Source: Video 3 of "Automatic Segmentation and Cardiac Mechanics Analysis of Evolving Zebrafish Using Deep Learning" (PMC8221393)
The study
The authors image beating hearts of living, anaesthetised tg(cmlc2:gfp) zebrafish embryos (GFP in heart muscle) at 2 to 5 days postfertilization by light-sheet microscopy, synchronise the slices into 4D data, and use a U-net neural network to segment the space inside the heart.

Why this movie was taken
The text cites it, with Video 4, where it describes dividing the inner volume into atrium and ventricle by 3D erosion and dilation. It has no caption of its own. The first and last frames show one computer-rendered red surface, presumably the segmented inner volume and not raw fluorescence; the meaning of the brighter red patches is not stated. Single panel, scale bar 30 µm. The stage is not stated (related figure panels are 4 days postfertilization). The printed clock runs 0 to 99 s over 100 frames, possibly a software frame counter and not true heartbeat time.

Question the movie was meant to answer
What shape does the segmented inner space of the heart have, how does it change over time, and can its chambers be told apart?

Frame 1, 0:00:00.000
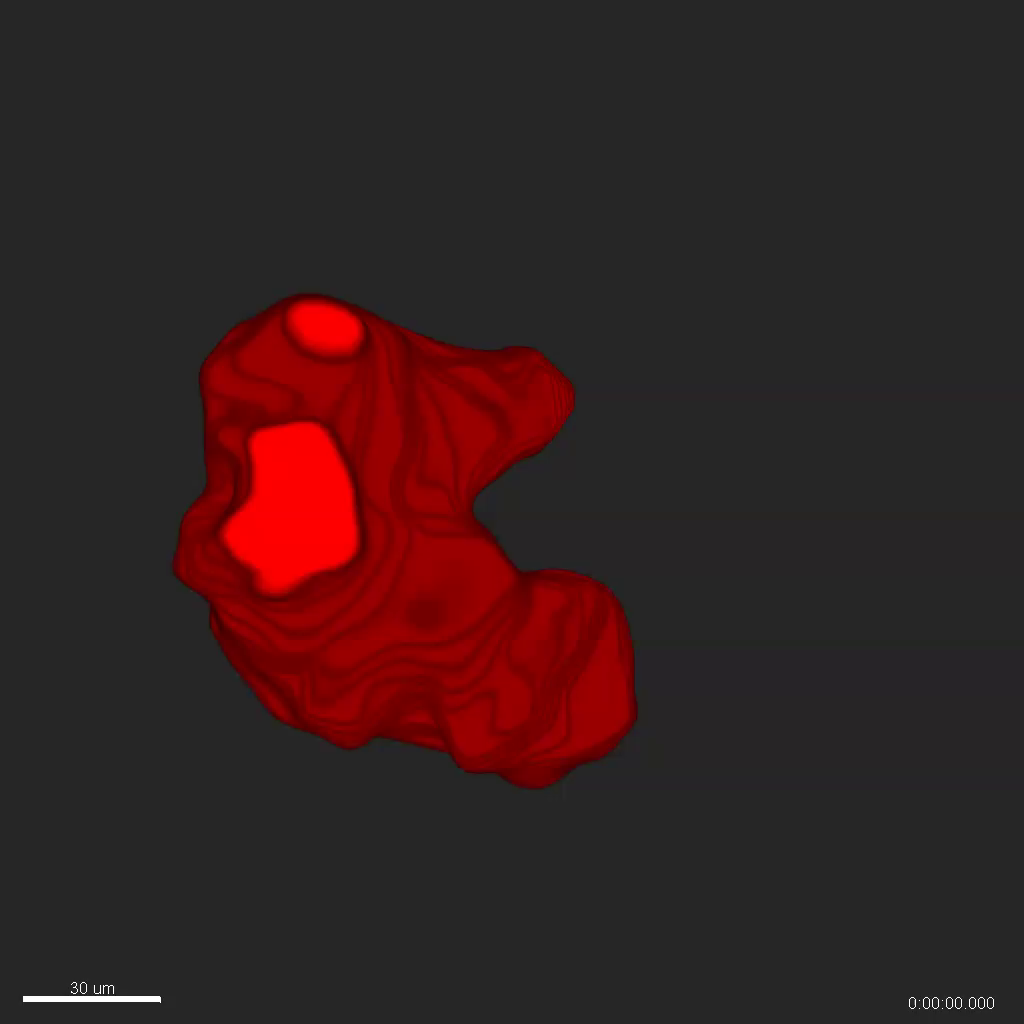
The system is the blood-pumping heart of a zebrafish embryo, shown as the space its muscle encloses. In tg(cmlc2:gfp) fish, cardiomyocytes make GFP, so the muscle wall glows and the cavity is dark; this surface is presumably the network's segmentation of that cavity, which can also include the thin endocardium and any cardiac jelly. In embryos of this age, blood normally enters the atrium from the sinus venosus, crosses the atrioventricular canal into the ventricle, and leaves through the outflow tract. A wave of excitation contracts the atrium first, then the ventricle, so the two cavities should shrink and refill out of phase.

Only one chamber appears to be shown here, already split from its partner. A companion movie of very probably the same heart, undivided, shows two chambers joined by a narrow bridge, and this surface, about 100 µm across, matches just one of them. Its slim lobe lies on that bridge, so it is probably the stump of the atrioventricular canal; the notch separates this stump from a blunt lobe of the same chamber. In the companion the matching chamber has a ridged wall and its partner a smoother one. Trabeculae form first in the ventricle (PMC5477525), so this is probably the ventricle, but no chamber marker proves it. The sharp-edged bright patches may be where the volume was cut at the stack's edge; the fine terraces probably reflect slice steps, not trabeculae.

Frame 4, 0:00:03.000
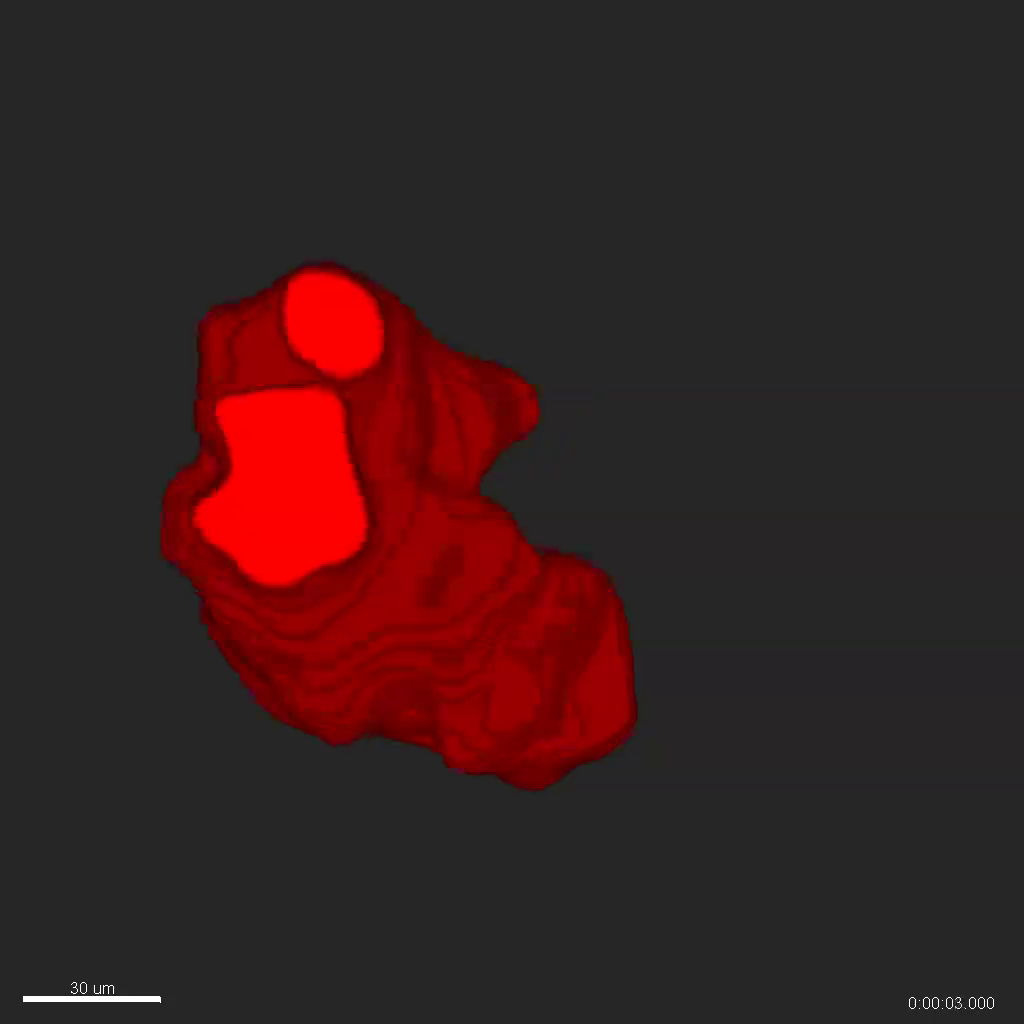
The chamber is probably filling, since its broad body enlarges while its partner empties. The body extends about 7 µm at its far end and bulges slightly at its outer side, while the blunt lobe across the notch barely moves, so this is not a simple shift of the whole heart. In a companion movie running in step, the partner chamber's outline shrinks by nearly 30% over the same interval. That exchange fits blood being pushed across the atrioventricular canal and stretching relaxed muscle here, although the flow itself is not imaged. Both bright patches enlarge at every step, fastest at first. If they are cut faces, more of the cavity is crossing the stack's edge through filling, or because the beating heart is swinging or twisting toward that edge.

The slim lobe next to the body ends shorter, but its tip retracts, reappears and retracts again. As the canal stump it probably ends wherever the chambers were cut apart, so these jumps more likely show the cut moving than muscle contracting.

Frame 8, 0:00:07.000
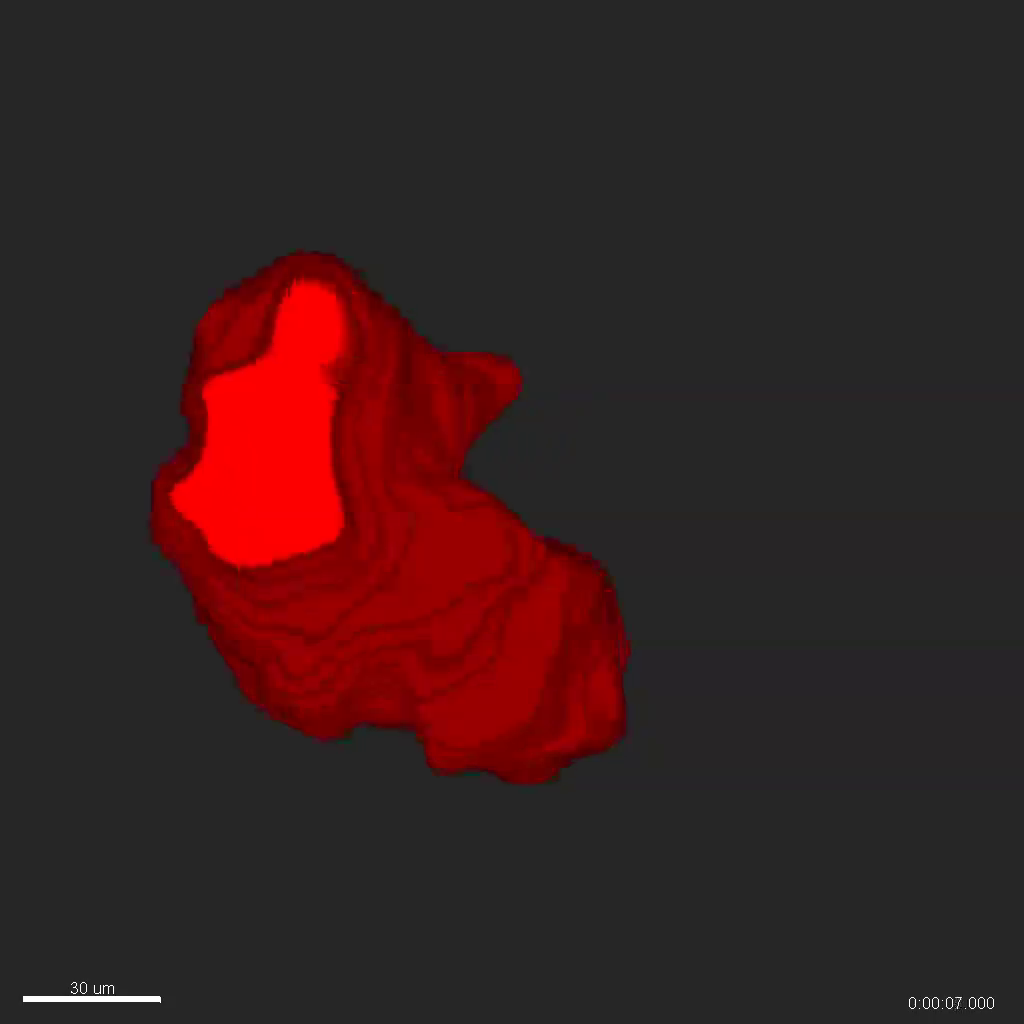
The chamber is nearing the end of filling, and the heart now looks more as if it is shifting and twisting than swelling. Most of the cavity's outline moves the same way by about 2 µm, while its overall width stays nearly constant and its length barely grows. The partner chamber's outline reaches its smallest at 6 s in the companion movie, so little more blood should be arriving. A beating heart moves bodily because its muscle shortens while vessels tether its ends, so the contracting partner could be pulling this chamber along.

The two bright patches join through a bridge, while the rounder one narrows and its margin softens. If they are cut faces, the lumen between them has reached the stack's edge as the rounder part tips away. They belong to one continuous space here. Their combined area does not clearly grow, which agrees with a plateau in filling.

The slim lobe beside the notch becomes slimmer and more pointed, perhaps from local narrowing of the canal stump or rotation.

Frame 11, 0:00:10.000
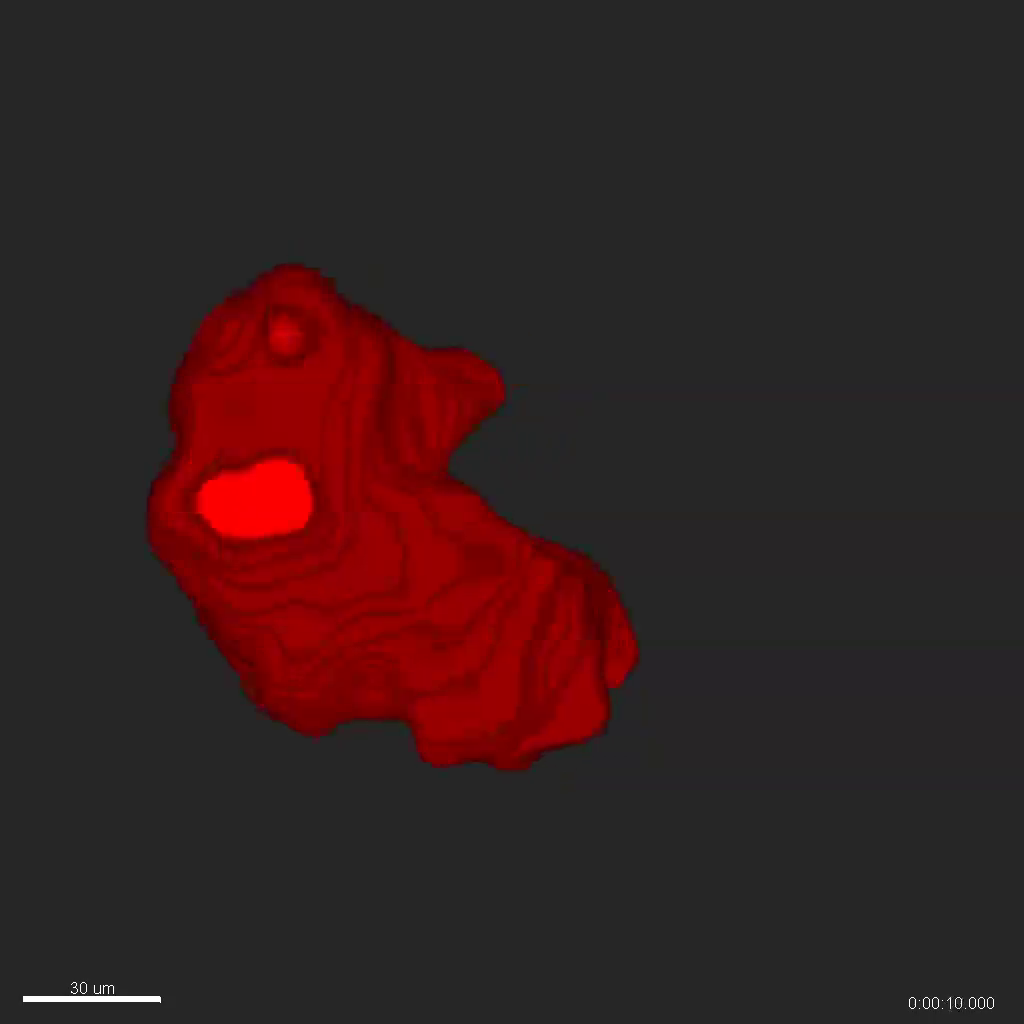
The chamber is probably starting to contract here, although part of the change could still be the chamber tilting away from the stack's edge. The cavity's two opposite ends draw inward by about 3 µm each, shortening it by roughly 5%, mostly in the last two steps. Bodily drift would move both ends the same way, so this favours shortening of the muscle wall or rotation. The cavity does not narrow everywhere: the broad body's outer shoulder moves out by about 3 µm and the wall beside the notch moves the same way, so a sideways swing accompanies the shortening. The partner chamber's outline grows by about 40% meanwhile, which fits one chamber refilling as the other begins to squeeze.

The bright patch shrinks to about a quarter of its area, retreating from the outer end first. If it is a cut face, the lumen there has drawn back from the edge, perhaps by only one slice, since a flat terrace is left behind. The rounder part is isolated as a small, shaded dome, probably a bump in the lumen.

The slim lobe lengthens and then snaps back, so the tip of this canal stump remains unreliable.

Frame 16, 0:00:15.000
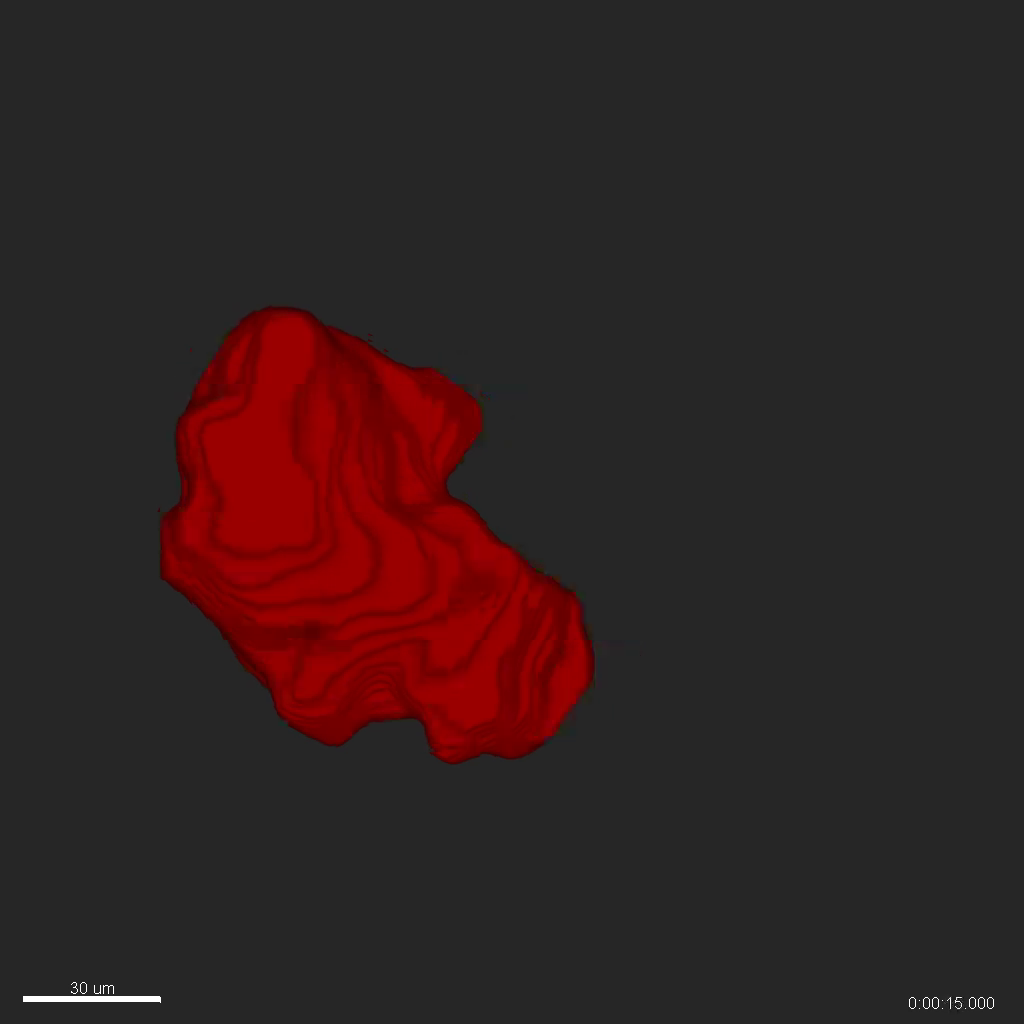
The contraction begun earlier now looks real: the chamber is drawing in from several sides, which fits its muscle wall shortening in systole. The end of the broad body, above the bright patch, retreats steadily by about 2 µm per step, roughly 9 µm in all, while the margin opposite hardly moves. The outer shoulder reverses its earlier outward move and withdraws by about 3 µm or more. The outline ends about a tenth shorter and narrower, which bodily drift cannot explain, although rotation could contribute.

The bright patch shrinks to nothing and the terrace beneath it narrows, so the lumen is probably receding in depth too. Together these changes make a loss of volume, and thus blood being expelled, more likely. The partner chamber swells in exchange: its outline grows by about 30% in the companion movie, as expected of two chambers beating in turn.

The slim lobe and the thin flap across the notch hold steady, then withdraw 8–10 µm in the last step. That jump suggests lost or recut thin regions more than muscle shortening, because a tongue of lumen in the flap's place is still present in the undivided companion.

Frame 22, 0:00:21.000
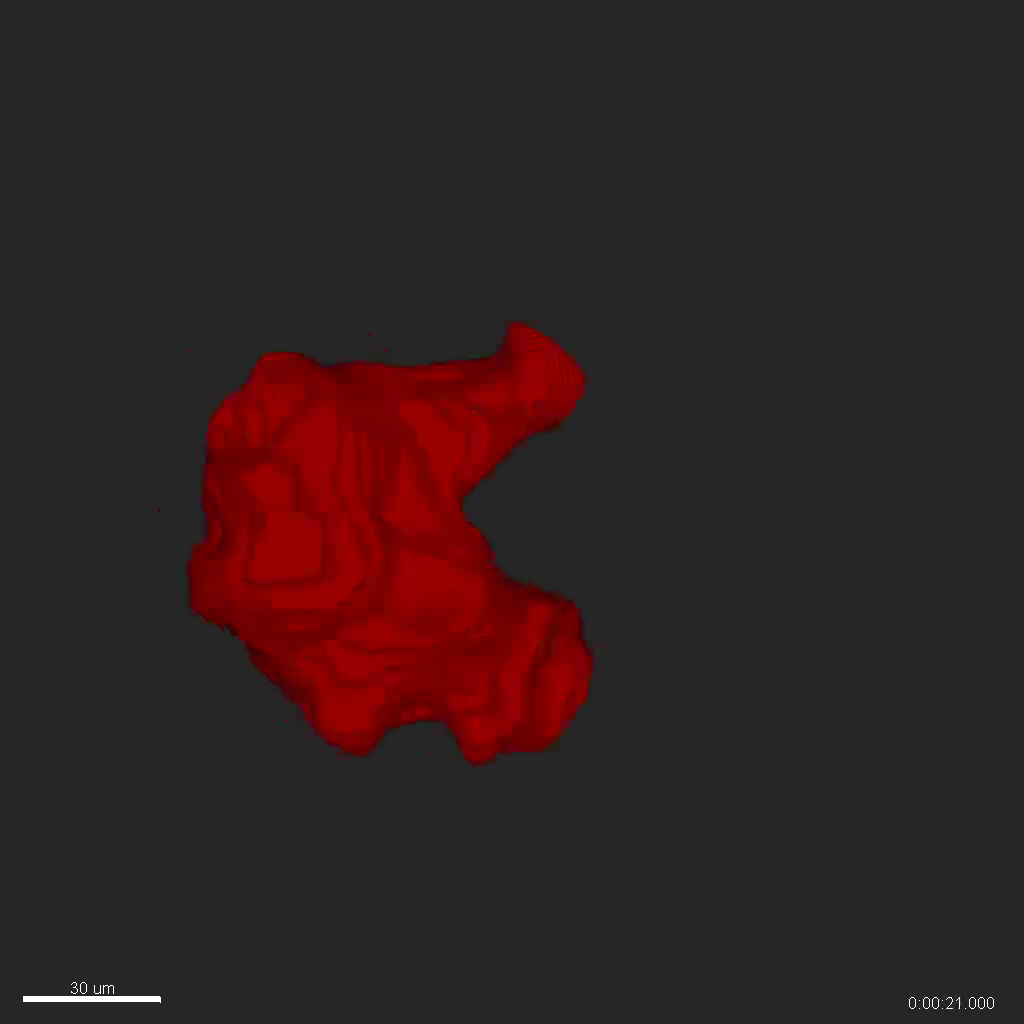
The broad body is still emptying, probably late in its contraction, while its partner holds most of its refill. Its far end draws in by about 10 µm at a steady pace and its outer side by about 6 µm, while the opposite end stays put as if tethered, although twisting could add to this. The partner chamber's outline grows by only about 6% in the companion movie, so its filling has slowed to a plateau.

The slim lobe beside the body lengthens by roughly 22 µm, slowly at first, then by about 9 µm in the last step, ending in a flared tip. In the undivided companion this lobe lies on the bridge between the chambers, and the flared tip reaches to the partner. It is therefore probably the atrioventricular canal, and the last jump more likely means that a longer piece of canal was kept on this side when the chambers were separated than that blood opened a passage. The flat terrace flickers but ends smaller, so depth loss remains tentative.

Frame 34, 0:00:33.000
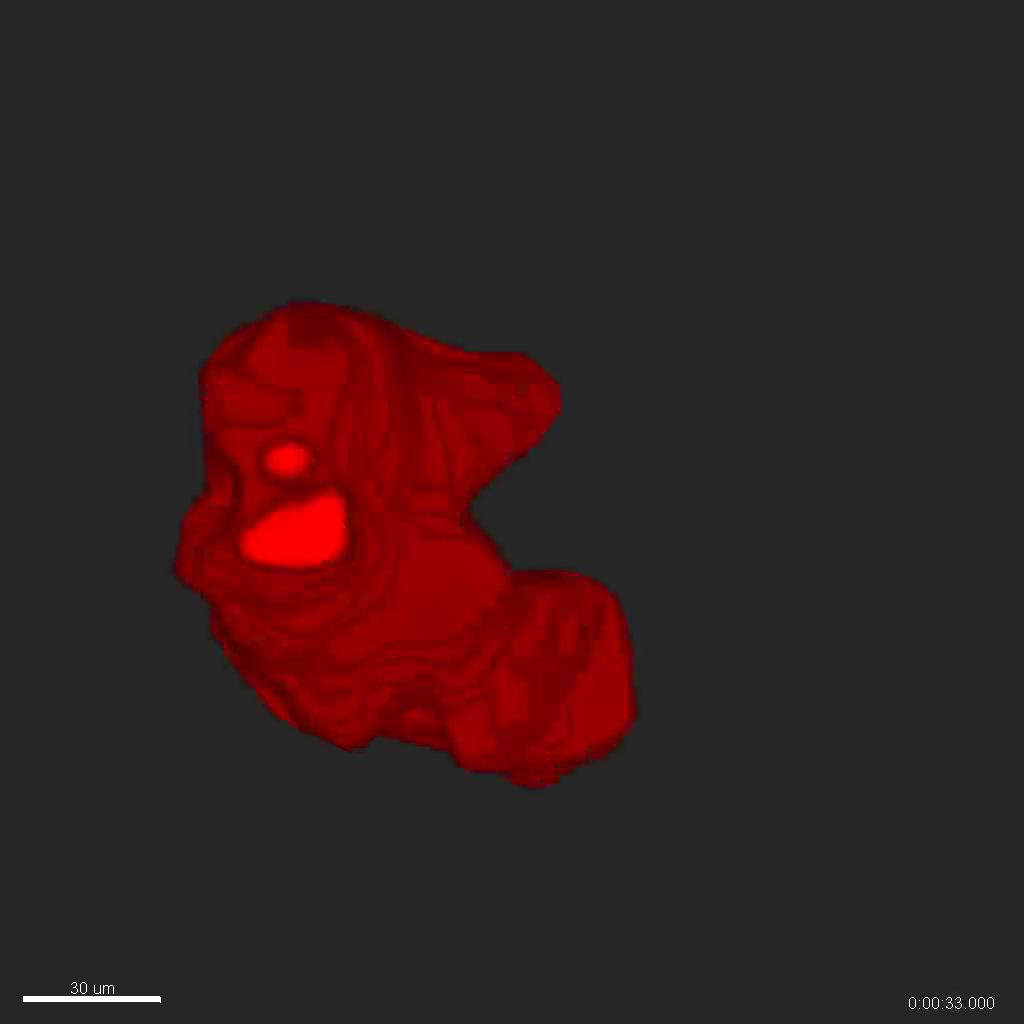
The heart passes through a turnaround: this chamber reaches its most contracted state and refills just as its partner starts to empty. The broad body's far end keeps retreating by about 4 µm until roughly 27 s, pauses, then rebounds by about 14 µm between 29 and 33 s. Its other margins move outward too, which drift alone cannot do. In the companion movie the partner chamber's outline is largest at 26–28 s and then falls by about a third by 33 s. Probably the cardiomyocytes here are relaxing, and blood driven across the canal is stretching the wall outward.

The bright patches also return, again one rounder and one larger. If they are cut faces, the lumen has swung or swelled back to the stack's edge, as a repeating beat predicts.

The blunt lobe across the notch vanishes abruptly around 27 s and returns around 31 s. The undivided companion keeps this lobe at 28 and 30 s, so it did not collapse; it was probably cut off with its narrow neck in processing. The slim lobe's flared tip also disappears in one step, at 23 s, as expected if the cut along the canal moves.

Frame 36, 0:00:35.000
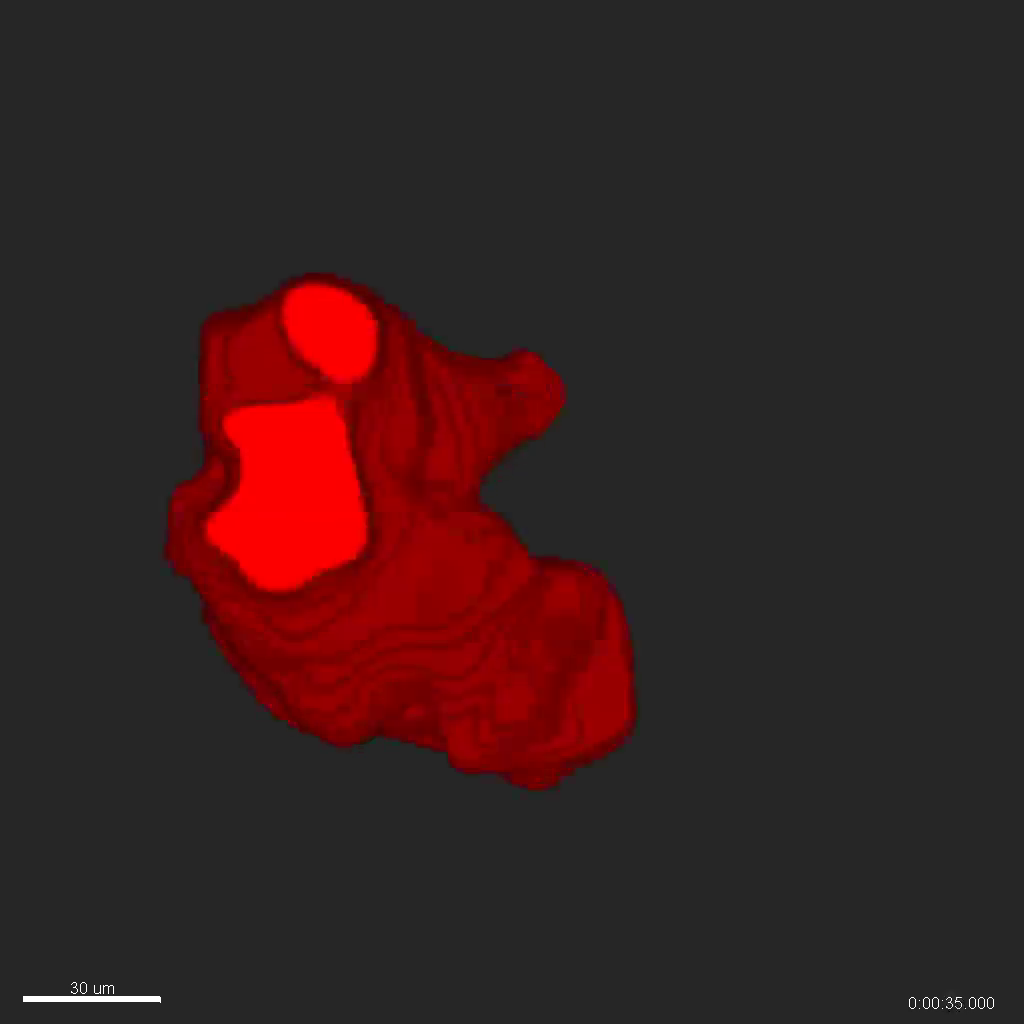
The chamber is still filling, but growth is now confined to the broad body, which suggests that its relaxed muscle wall is being stretched by blood while the lobe across the notch has reached a pause. The body's far end advances about 3 µm per step, 6 µm in all. Its outer shoulder moves out by nearly 2 µm, and the wall bordering the notch bulges outward. The opposite lobe's outer edge stays put, so drift alone cannot explain this, although twisting could contribute. The partner chamber's outline shrinks by about a fifth over the same two steps, a likely source of the blood.

The main bright patch grows roughly fourfold, mostly in the first step, apparently absorbing the small rounder one, while a new round patch opens at the far end. If these are cut faces, more lumen is crossing the stack's edge. The slim lobe beside the notch slims, perhaps by rotation.

This resembles the expansion at 0–3 s, hinting at a beat of roughly 33 clock units. The round patch is therefore not a fixed landmark.

